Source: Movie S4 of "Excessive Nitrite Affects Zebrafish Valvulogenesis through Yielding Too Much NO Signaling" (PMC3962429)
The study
The authors keep zebrafish embryos in water containing sodium nitrite, a common food additive and water pollutant, and test whether and how it affects development of the heart and its valves. Controls receive the same amount of sodium chloride.

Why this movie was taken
It shows the heart region of one living nitrite-exposed embryo at 108 hpf (hours post fertilization), as the counterpart to a movie of an unexposed control. The caption gives 100 mg/l nitrite from 10 to 76 hpf; other 108 hpf experiments in the paper describe exposure up to 108 hpf, so the exact end of exposure is unsure. Embryos were anaesthetised, mounted in 3% methyl cellulose and filmed with a digital camera on a dissecting microscope. Single panel, ordinary transmitted-light view, with no fluorescent marker evident; the strain is not stated for this movie. The heart has two chambers, atrium and ventricle, which are not labelled in the frames. No clock or scale bar is printed; frame interval and scale are not given.

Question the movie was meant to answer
How does blood move through the heart as it beats in a nitrite-exposed embryo?

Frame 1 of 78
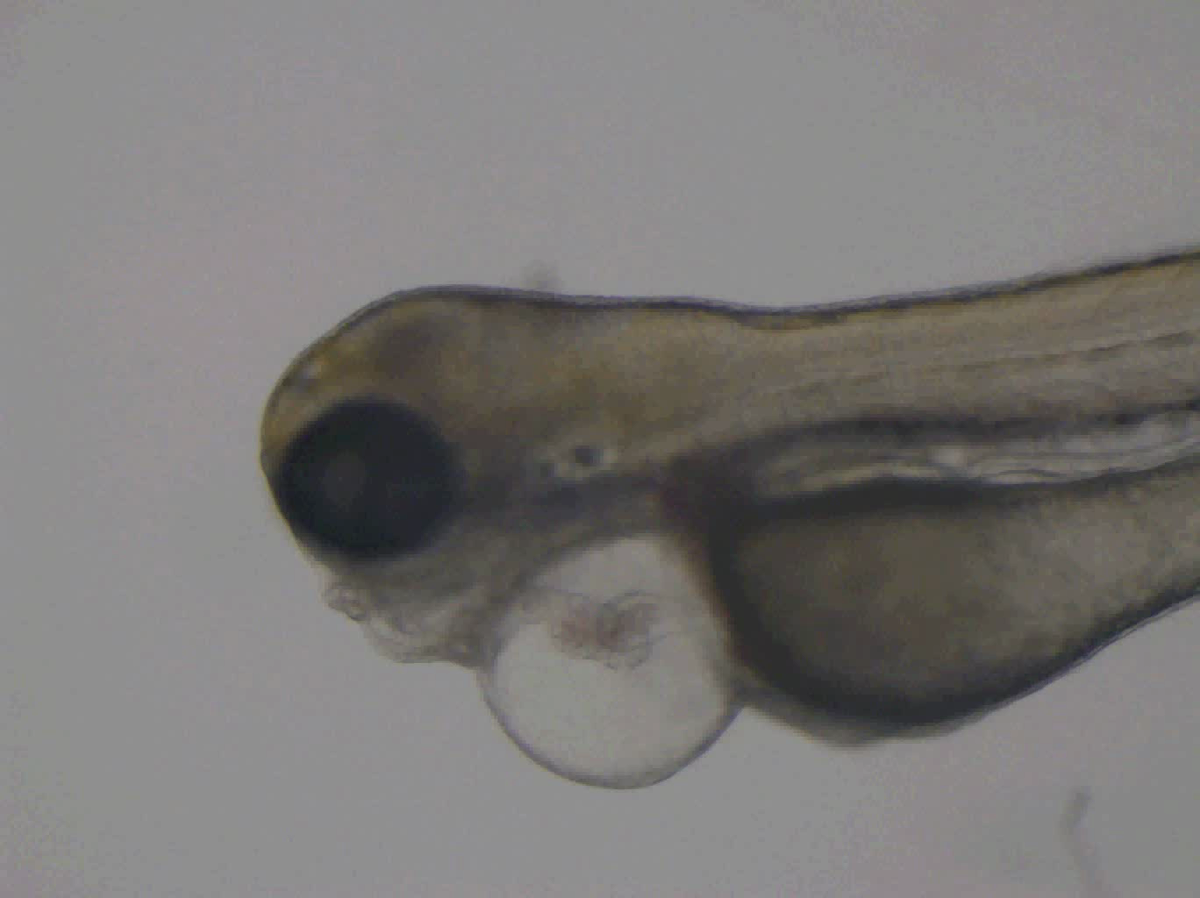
The zebrafish embryonic heart is a two-chambered pump in series. Venous blood collects at the sinus venosus beside the yolk, enters the atrium, crosses the atrioventricular canal into the ventricle, and leaves through the outflow tract toward the pharyngeal arches. Normally the atrium contracts before the ventricle, and by about this age developing valve leaflets help stop blood slipping back; in other work leaflets were evident in all control embryos by 96 hpf (PMC2773122). The movie asks whether blood still advances one way with each beat after nitrite exposure; a single frame cannot show that.

This embryo is already clearly abnormal. Fluid has ballooned the pericardial sac into a clear sphere beneath the head, and the heart hangs inside as a small, thin-walled structure instead of filling the space. The faint red within it shows that blood cells do reach the lumen, although the chambers cannot be told apart with confidence. A darker red patch where the yolk meets the body, near the expected venous inflow, probably marks pooled blood, as would happen if the heart cleared its return poorly. The lower jaw is short and no swim bladder can be made out, so the defect is probably not confined to the heart; the bulky yolk says little, because an unexposed embryo of the same age also keeps a large one. Oedema can follow from weak pumping, but also from leaky vessels or disturbed salt and water balance, so it does not by itself identify a valve defect.

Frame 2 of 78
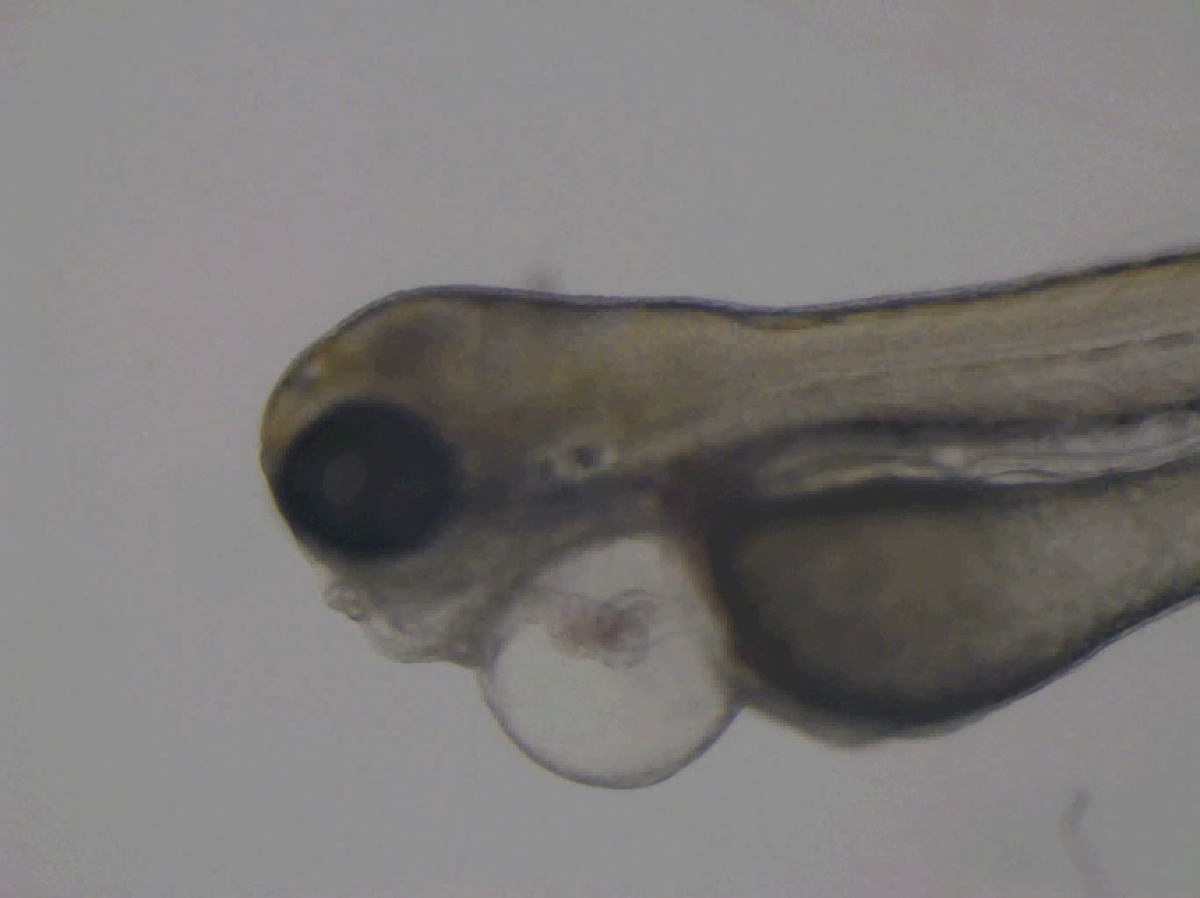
The heart is probably beating: within one frame, its blood has been redistributed while the head, yolk and pericardial wall stay put. The red spread across the head-facing part of the heart has drawn into a denser patch nearer its middle, and the thin wall around it has changed outline slightly. A contracting chamber squeezing its blood toward the junction with its neighbour would do this. So would blood slipping back through an incompletely closed atrioventricular canal, and two frames cannot separate forward flow from backflow.

Blood remains at the expected venous inflow, consistent with the pooling suggested earlier, and no column of blood is seen crossing from there to the heart. The distended pericardial sac does not visibly change, as expected for fluid that accumulated long before this beat.

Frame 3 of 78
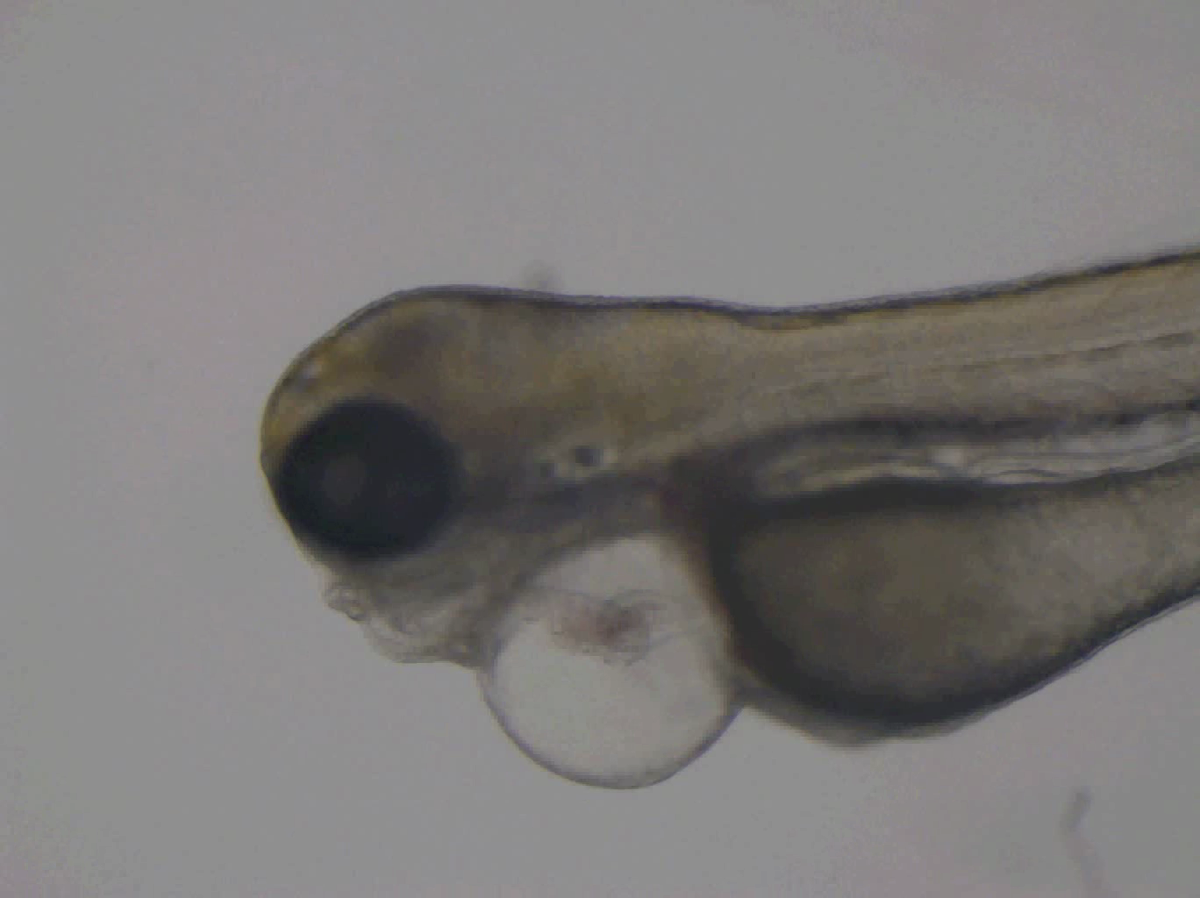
Blood continues to leave the head-facing part of the heart, presumably the ventricle, and to gather at the middle and in the adjoining upper part of the yolk-facing loop, probably the atrium. The head-facing part has paled clearly since the last frame, while the middle patch has become denser and spread toward the yolk side. The lower wall of the loop looks slightly drawn up.

A ventricle contracting and pushing blood back through a leaky atrioventricular canal would give this pattern. So would a ventricle ejecting toward the head while the atrium separately refills from the veins. The paling and the darkening happen side by side and together, which makes some exchange between the two parts plausible, but overlap of thin chambers prevents proof. No stream is seen entering from the venous inflow, where blood remains without visible drainage.

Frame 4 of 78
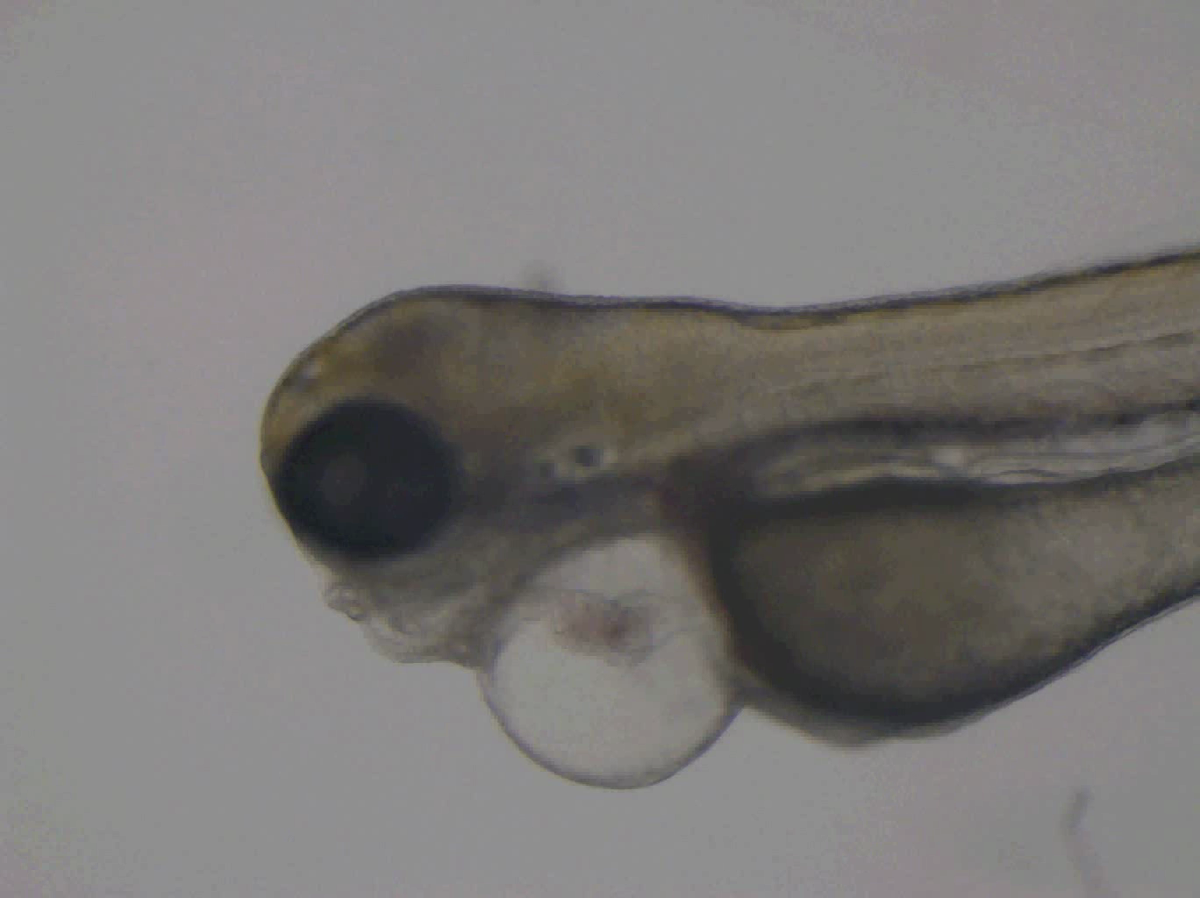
The direction of blood movement begins to reverse. The head-facing part of the heart, presumably the ventricle, is probably taking in a little blood: its faint red signal recovers slightly and reaches farther toward the head and the upper wall, while the dense patch near the middle and the blood in the yolk-facing part, the probable atrium, become a little less concentrated.

Together these fit the start of atrial contraction, pushing blood across the atrioventricular canal as the ventricle relaxes. The shift is small, however, and a thin wall turning out of focus, or blood merely spreading within one chamber, could look similar. Most of the blood still remains near the middle. Whether what enters the ventricle stays there or slips back can only be judged when the ventricle next contracts. The venous inflow shows no clear emptying.

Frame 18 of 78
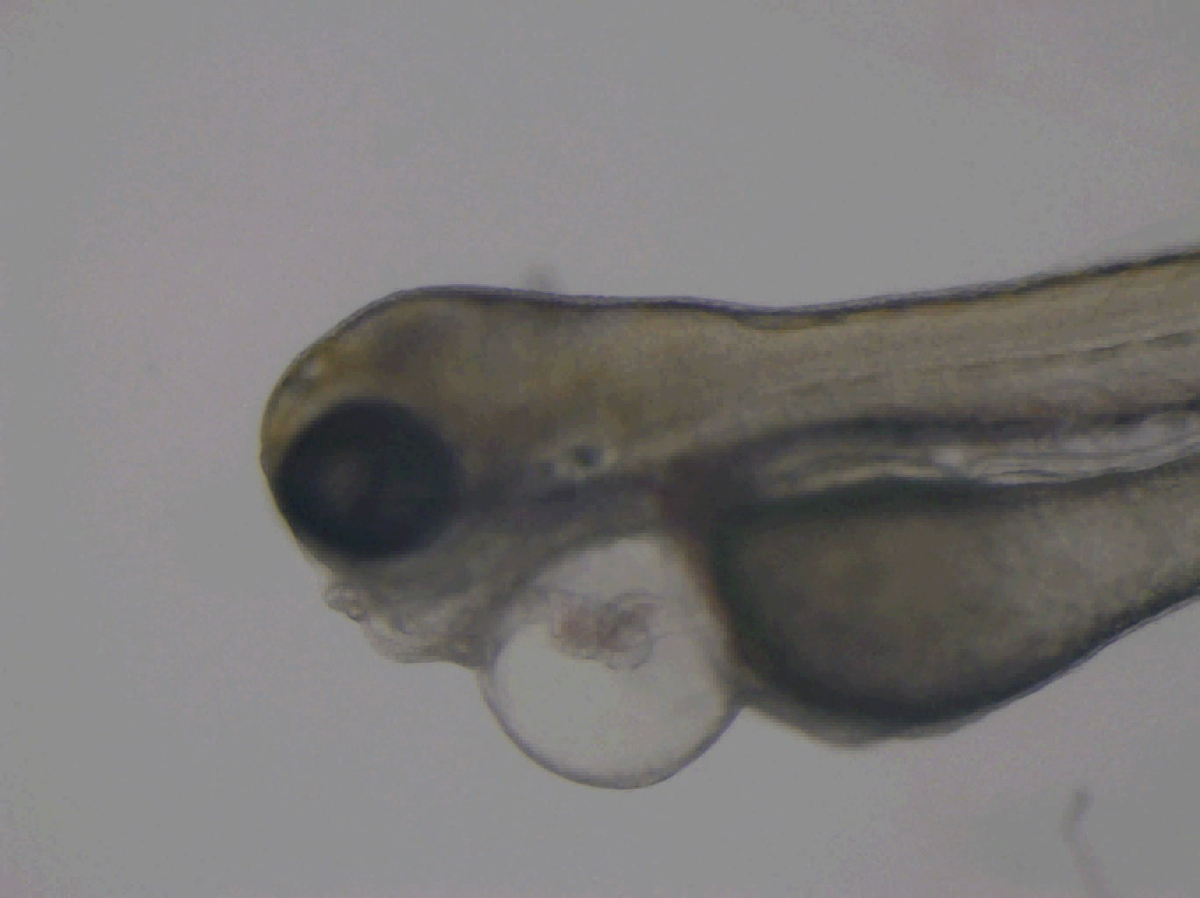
The heart has passed through two rounds of filling and return since the last note. Near frames 5 and 14, blood leaves the middle and the yolk-facing part abruptly, within one or two frames, and appears in the head-facing part, the presumed ventricle, as the lower wall of the yolk-facing loop swings downward. This fits a brisk atrial contraction filling the ventricle. Over the following seven or so frames the head-facing part pales again and the middle refills, a slower return.

The present frame lies within the second return. Blood forms two adjoining patches, with a paler gap between them, and the head-facing patch is thinning as the yolk-facing one darkens. Blood rocking back through a poorly closing atrioventricular canal could do this, but so could ventricular ejection coinciding with atrial filling. The head end of the heart, where the outflow tract should lie, darkens briefly in frames 8–9 and again now, so a small ejection is possible, though wall movement could look the same. The pericardial sac is as distended as before, and blood still sits at the venous inflow.

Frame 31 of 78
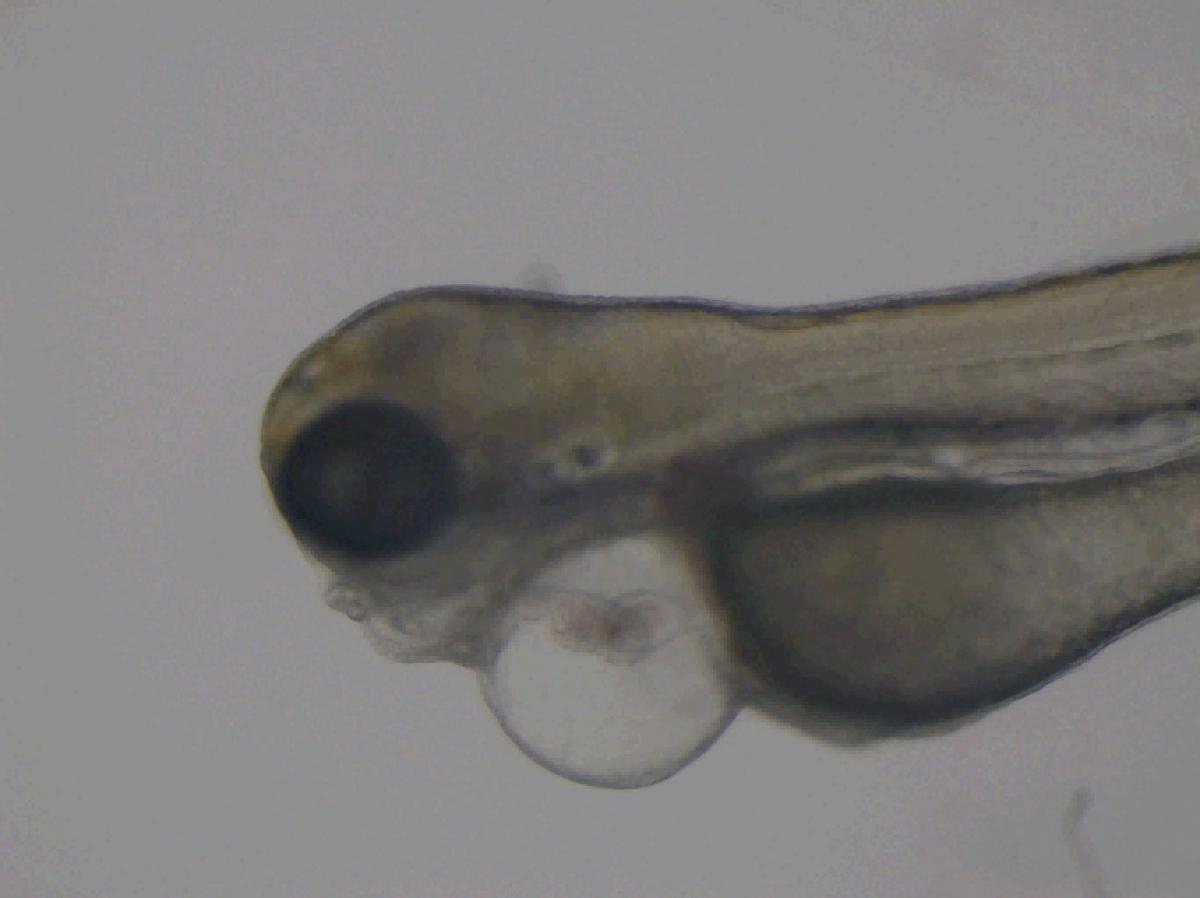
The heart keeps beating, and the latest full cycle shows its two phases plainly. At frames 23–24 blood drops out of the middle and the yolk-facing loop and fills the head-facing part, the presumed ventricle. By frame 31 the reverse has happened: the ventricle has paled by roughly a quarter and a dense patch has re-formed at the middle, around the presumed atrioventricular junction, closing the paler gap between two patches seen earlier. That gap was therefore a beat phase, not a lasting separation of the chambers' blood.

The ventricle still holds blood at its palest, which suggests incomplete emptying. Its loss mirrors the gain at the middle, as expected if much of the blood rocks back across the canal, but venous refilling of the atrium at the same phase would also darken the middle. A faint darkening at the head end of the heart, midway through the ventricle's paling, may mark a small forward stroke. The venous inflow remains blood-filled and the pericardial sac equally swollen, showing no sign of recovery or further decline.

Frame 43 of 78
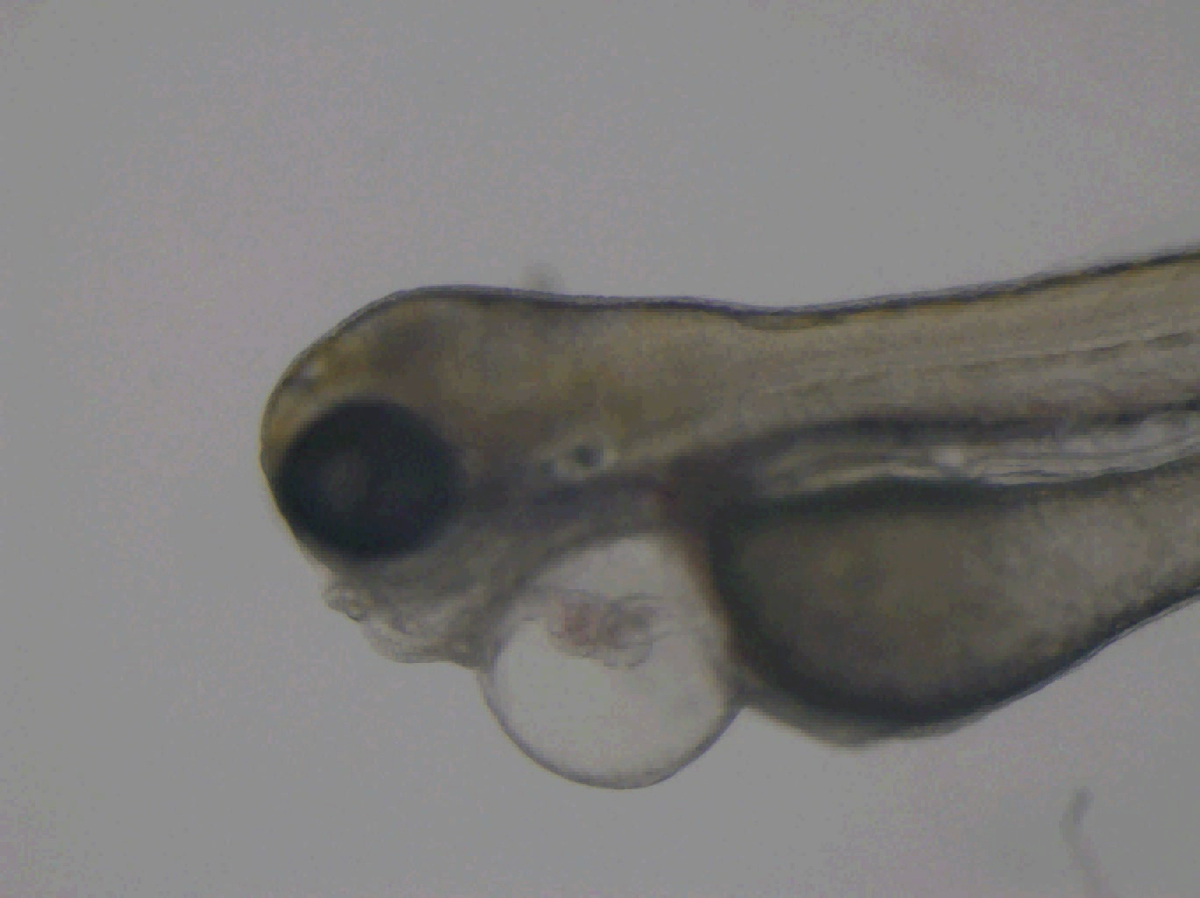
The heart repeats the same transfer twice more, near frames 33 and 42. Just before the latest one, blood sits as a dense patch near the middle. Between frames 41 and 42 it shifts into the head-facing part, the presumed ventricle, leaving the yolk-facing loop paler with its crumpled wall plainly outlined. This is probably the atrium contracting and pushing blood across the atrioventricular canal as the ventricle fills, and its abruptness shows that the atrial muscle still contracts briskly.

Filling the ventricle does not prove useful output, however. The middle patch must re-form with each beat, and the frames cannot show whether fresh venous blood or blood returning from the ventricle supplies it. No beat-by-beat stream is visible between the venous inflow and the heart, which favours a large returning share without excluding faint inflow. The swollen pericardial sac and the blood remaining along the front of the yolk still fit poor net pumping.

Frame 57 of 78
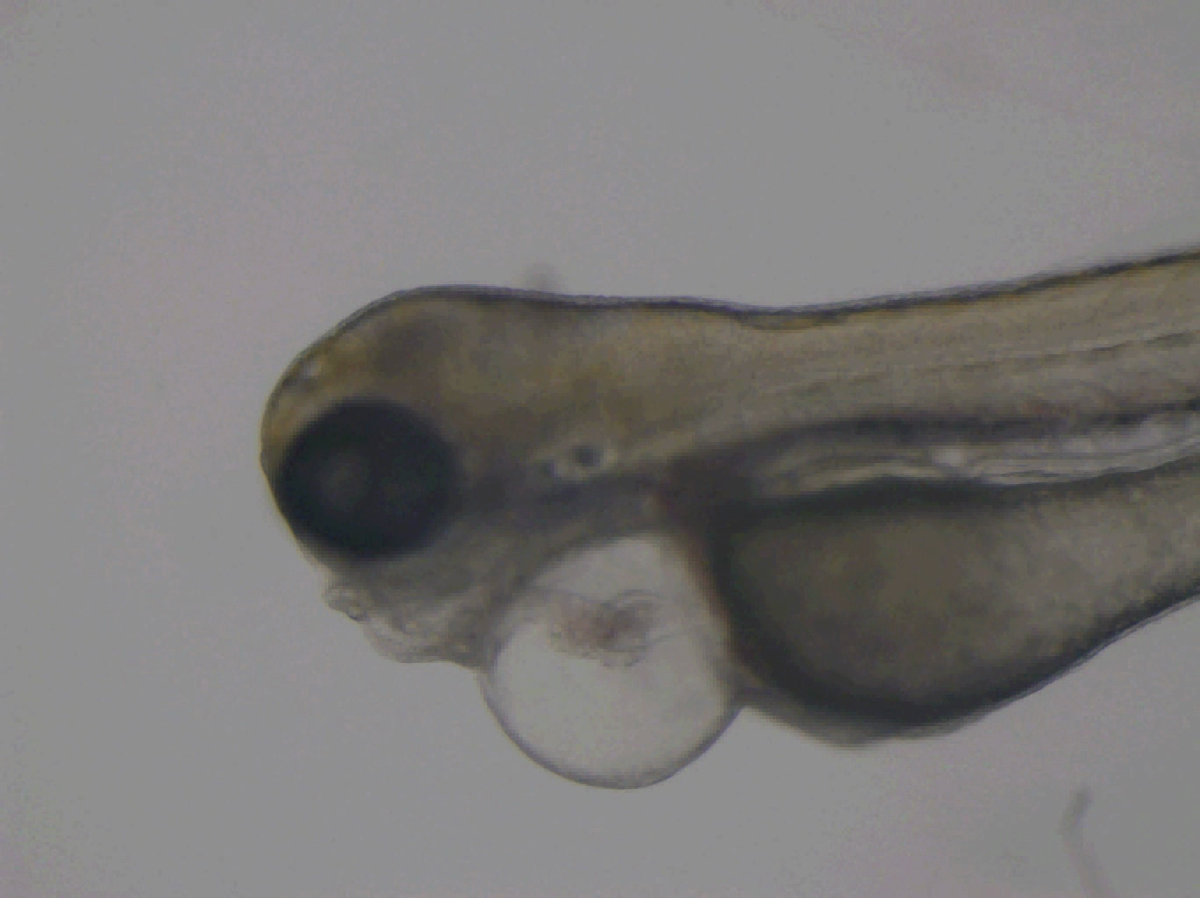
The heart keeps beating in the same weakened state, and this beat shows the counterpart of the atrial transfer. After the shift near frame 52, blood lies mainly in the head-facing part, the presumed ventricle, with the yolk-facing loop pale. As the beat proceeds, the head-facing part pales modestly and blood gathers at the middle, reaching into the near side of the loop. The blood therefore appears to rock between the two parts.

Backflow through a poorly closing atrioventricular canal as the ventricle contracts would explain this, but so would ventricular ejection while the atrium refills from the veins. The head end of the heart, the expected outflow tract, darkens for about two frames in each beat, at frames 45–46 and 55–56, three to four frames after the ventricle fills. That timing fits a small forward stroke into the outflow tract, although a contracting wall would look alike and nothing can be followed on toward the pharyngeal arches. No pulse is seen arriving from the venous side. The ventricle also keeps some blood, suggesting incomplete emptying. Pericardial swelling and the blood along the front of the yolk are unchanged, so continued beating has not visibly relieved the congestion.

